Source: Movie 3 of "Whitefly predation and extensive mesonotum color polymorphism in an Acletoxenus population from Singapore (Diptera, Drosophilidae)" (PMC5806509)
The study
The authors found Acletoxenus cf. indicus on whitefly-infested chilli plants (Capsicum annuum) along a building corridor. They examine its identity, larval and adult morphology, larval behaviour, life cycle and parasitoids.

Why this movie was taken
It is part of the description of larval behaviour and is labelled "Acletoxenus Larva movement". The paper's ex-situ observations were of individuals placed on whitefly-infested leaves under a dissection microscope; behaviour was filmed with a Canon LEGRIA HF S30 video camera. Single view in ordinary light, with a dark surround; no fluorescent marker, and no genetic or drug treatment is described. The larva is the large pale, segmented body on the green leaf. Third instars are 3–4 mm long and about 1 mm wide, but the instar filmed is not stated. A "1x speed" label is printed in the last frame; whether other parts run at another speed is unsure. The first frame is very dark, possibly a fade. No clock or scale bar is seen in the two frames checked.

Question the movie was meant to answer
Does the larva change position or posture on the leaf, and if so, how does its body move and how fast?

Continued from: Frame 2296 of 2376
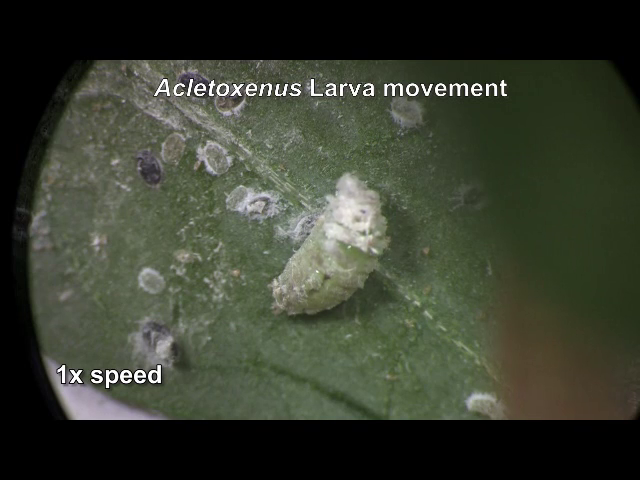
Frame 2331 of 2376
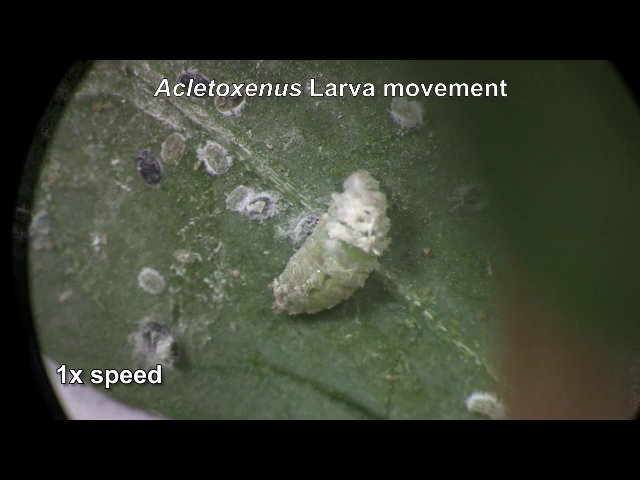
The larva reverses its sweep, but only at the end of its body: the head tip stretches slightly and swings back, away from the midrib whitefly, by roughly 5–8% of a body length. This takes just over a second, in two small jumps, with slightly more of the shift in the second half. The tail holds still, and the wax plates with the dark spots move much less, so bending is concentrated in the last few segments. Longitudinal muscles on the stretched flank are probably shortening while the inner flank relaxes, with fluid pressure extending the tip.

As it extends, a rounded, less waxy, greyish end shows beyond the plates, perhaps the same brown tip seen in the earlier clip. In *Drosophila*, the small head segments can telescope in and out like this during searching. No mouthhooks are resolved. Turning away from the whitefly again fits exploration more than feeding.

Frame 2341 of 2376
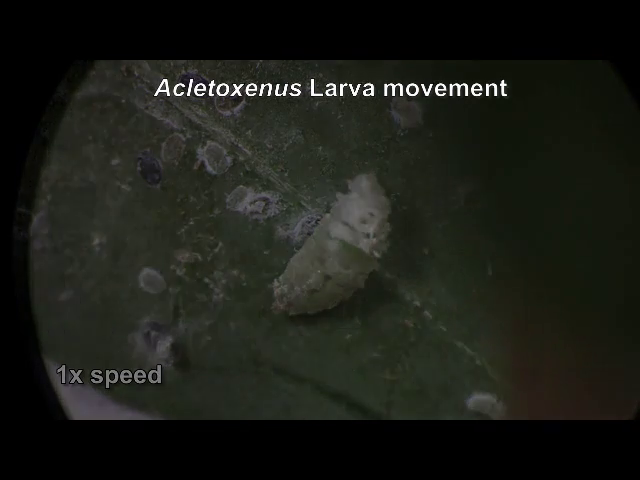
The larva carries its sweep away from the midrib whitefly a little further. The head tip shifts by only about 2% of body length, spread over the interval, while the tail and the surrounding whiteflies stay fixed. This fits the end of the same bend, with the first few segments still being pulled by muscles on the outer flank against a gripping tail. The whole interval lasts under half a second and the clip is fading out, so it does not show whether the larva then finishes its sweep, pauses or crawls on.

The footage thus ends with the larva searching rather than feeding. It has shown backward and forward strides, turns and repeated head sweeps. The head identity rests on companion footage of the waxy end at its prey, on these sweeps and on the brief whitefly contact in the 4x clip, because mouthhooks are never resolved here.

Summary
This legless fly larva moves by waves of shortening along a soft, fluid-filled body, probably by segmental muscle contraction against a gripping end. The waxy end is very probably the head: companion footage shows it at whitefly prey, and here it sweeps and touches a whitefly. The opening (frames 1–211) is a frozen title picture and says nothing about rest. In the 4x clip, the larva first backs up the leaf, greenish tail leading (246–356), and its head lets go of a whitefly case on the way (near 300). It then sweeps its head and turns by roughly a right angle (356–651, about 40–47 seconds real time), dislodging a whitefly body near the margin. It crawls forward to the leaf edge, backs off (to 896), pivots, touches the displaced whitefly for about four to five seconds (near 1113–1145), and moves on head first (to 1251).

In the 1x clip (from about 1396), probably filmed earlier, the tail mostly holds still, with two forward steps of about a tenth of a body length. The head repeatedly stretches and sweeps from side to side, probably through unequal contraction of the two flanks, as in *Drosophila* (PMC3156121). No feeding was seen. Real times assume the speed labels and 25–30 frames per second.

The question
The movie answers largely yes. The larva changes both position (246–356, 651–896) and posture (356–651, 1411–2331). Its fastest sustained crawl, frames 261–341, is backward and covers just over half a body length in 11–13 seconds, or about 4–5% per second, in strides of roughly three seconds. Turns and sweeps take about 10–47 seconds. Without a scale bar or known instar, this cannot be converted to millimetres.

The close views show the waves the caption claims. During backing, the head end shifts first and the tail about a second later (211–246); during forward steps, the tail shifts first and the middle and front follow one to two seconds later (1706–2001, 2001–2296). Muscle activity itself was not recorded.

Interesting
The wax coat covers mainly the head end and splits into plates along the furrows (1411, 2341), leaving the folds free to bend. The authors' caption says emptied whitefly cases are glued on with mucus. That the coat protects the larva is a guess. Test washed and coated larvae against predators and parasitoids.

Small tail-first steps precede sweeps of the head (1706–2001, 2001–2296). This could be a step-and-search routine for finding sparse, immobile prey. I am moderately sure of the order, but have only two examples. Film the mouthhooks from below through glass, and compare sweep rates with and without prey or prey odour.

The larva dislodges one whitefly body while sweeping, then touches and shifts it again and leaves within seconds (651–697, 1113–1149). It may reject empty or already eaten cases by touch or taste. The displacement is clear; rejection is speculative. Score each whitefly's condition before contact, and offer healthy, parasitised and empty ones.

